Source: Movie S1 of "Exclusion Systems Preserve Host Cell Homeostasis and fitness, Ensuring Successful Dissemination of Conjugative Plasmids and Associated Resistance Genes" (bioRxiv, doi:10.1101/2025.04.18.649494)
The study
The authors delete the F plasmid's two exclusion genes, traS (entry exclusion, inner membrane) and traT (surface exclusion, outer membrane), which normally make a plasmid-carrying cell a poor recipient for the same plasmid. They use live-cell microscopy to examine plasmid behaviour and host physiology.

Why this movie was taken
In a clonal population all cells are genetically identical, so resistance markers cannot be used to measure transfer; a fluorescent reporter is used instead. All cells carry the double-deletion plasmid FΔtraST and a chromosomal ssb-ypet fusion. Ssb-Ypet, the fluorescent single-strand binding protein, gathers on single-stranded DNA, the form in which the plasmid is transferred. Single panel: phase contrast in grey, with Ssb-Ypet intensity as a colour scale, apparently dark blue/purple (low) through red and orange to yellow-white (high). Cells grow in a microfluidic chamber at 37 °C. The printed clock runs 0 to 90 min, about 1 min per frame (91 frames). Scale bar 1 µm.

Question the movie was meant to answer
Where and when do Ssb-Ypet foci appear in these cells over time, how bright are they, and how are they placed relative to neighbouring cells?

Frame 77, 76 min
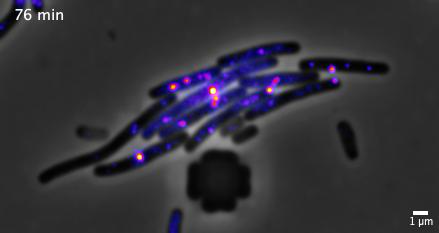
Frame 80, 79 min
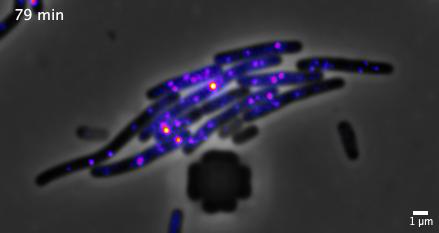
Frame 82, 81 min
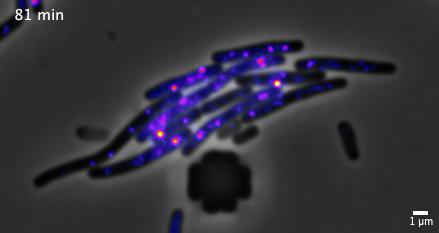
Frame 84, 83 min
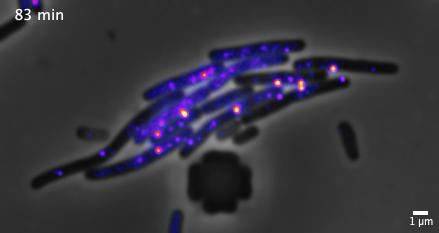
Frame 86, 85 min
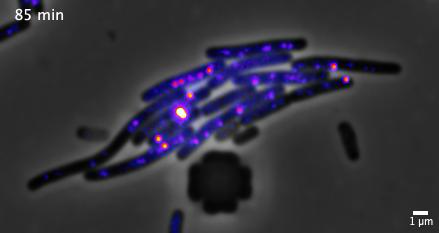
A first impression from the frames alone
Paired Ssb foci flare more than once across a gap between cells that do not visibly touch. Seen: a bright focus in the upper daughter faces one near the lower rod's pole at 76-77 min, disperses by 79, and the pair returns at 83-85 with both sides strong at 84. The centres are roughly 1 µm apart and a gap separates the cell outlines. Afterwards the lower focus outlasts the upper. Established: other work on F reports DNA transfer between cells that are not in wall contact, through the extended pilus. Inference: a repeated, time-matched pair makes remote transfer plausible here, and reuse of the same place would suggest a stable pilus bridge. The cells could still touch above or below the focal plane.

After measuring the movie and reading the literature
Repeated DNA-binding-protein flares facing across a cell gap
In one pair of bacteria separated by a visible gap of about 0.4 µm, facing spots of a DNA-binding protein lit up together twice, which fits plasmid DNA passing between them through a pilus, but no pilus was imaged and both remote and repeated transfer are already known.

The decisive tests cannot be made here: there is no pilus label, z-stack or transfer-dead Ssb control. What follows concerns one pair of cells in one movie.

In cells whose F plasmid lacks both exclusion genes, a single-strand binding protein gathers into bright spots where plasmid DNA is thought to leave or enter. Near the end of the movie two rods at the right edge, one presenting its flank and the other its pole, light up at facing spots. Both spots appear in frame 77 and are gone by 80; both reappear in 84 and are gone by 89. The first reader was right: 2 of 2 episodes are real. The lower focus outlasts the upper only in the second.

The rods are apart at the focal plane. In focus-free frames all 60 measured columns show a pale gap at least 0.4 µm wide; where the upper rod touches a third rod, 2 of 80 columns do. The sites are roughly reused, while the foci drift from 0.7 to 1.2 µm apart as the rods grow, which a rigid junction should resist.

The timing is suggestive, not decisive. The traces correlate at 0.67, the best of 23 shifts, and none of 46 sites elsewhere matches either focus as well. But the pair was chosen after viewing, the comparison sites were not tracked and fail their own positive control, frames 77 and 84 are busy across the colony, the lower rod also flares alone at 73, and close foci are common in this crowd. In frame 88 the upper focus has left the gap-facing edge.

Plasmid transfer between the two rods is the likeliest explanation (0.7), and a pilus the simplest route across the gap. A single stable bridge is not shown: an earlier weak pair at other sites (frames 69-70) favours fresh matings. One other pair of rods flares across a clear gap at frames 43-44 and again elsewhere from 46. The other movies cannot test any of this.

The preprint reports foci on both sides of the pore and repeated exchange, but no gap in the text found; Figure 1A shows another cluster, and Figures 4 and S1 do not address it. The ingredients are known. PMC9849209 reports same-minute paired foci and repeat transfers mostly at one membrane position; PMC10790687 shows transfer through a labelled pilus between separated cells. Only the combination, between two carriers, is left as new. The swap in brightness hints at exchange in both directions, but one clipped event cannot establish it.

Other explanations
1. Wall contact out of the focal plane or thinner than phase resolves (0.15): no z-stack; but both rods are sharp, and the control shows that side contact removes the halo.
2. Independent flares, each with another partner or from repair or replication (0.2): the lower cell flares alone at 73, frames 77 and 84 are busy, half of bright foci have a bright neighbour anyway and lagged frames give 0.40-0.48. Against: twice the same minute at facing sites; 0 of 46 other sites match as well (lenient test).
3. The middle rod's pole is a hidden partner (0.07): no focus at its pole in either episode, about 0.6 µm or more away.
4. Display or focus artefact (0.03): the flash is confined to frame 84.

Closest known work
PMC9849209 (opened; same group and reporter, wild-type F): foci on both sides, same-frame onset in 78% of 131 events, lateral donor and polar recipient sites, and repeat transfers, 92% from the same donor and 79% of those at the same membrane position. Same: paired, brief, repeated at one site. Differs: plasmid-free recipients; no gap described in the passages read.
PMC10790687 (opened; pED208, labelled pili): transfer through a pilus between cells about 2 to more than 5 µm apart. Same: transfer across a gap. Differs: pilus seen, SeqA reporter, other plasmid; repeats not described in the passages read.
Left as new: only the combination, repeated facing Ssb flares across a visible gap between two carriers lacking exclusion. Recalled lead, not tested: a 2023 PNAS paper on the F pilus and distant bacteria; the id tried was not available.

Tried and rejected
Fire colour-table decoding did not reach the white end and was dropped. Site windows in a check caught the pale gap; replaced by pole-anchored windows. Neighbour counts were barely above time-lagged ones (0.50 vs 0.40-0.48): uninformative. Automatic pale-midpoint count (116 of 222) is contaminated by focus glow and not used. Image-fixed site correlations fail their positive control in the moving colony, so they are weak support only. My arithmetic of about 0.03 for both strong upper onsets (77, 84) falling on the lower cell's four onsets (69, 73, 77, 84) in 22 frames is post hoc and assumes independent frames.

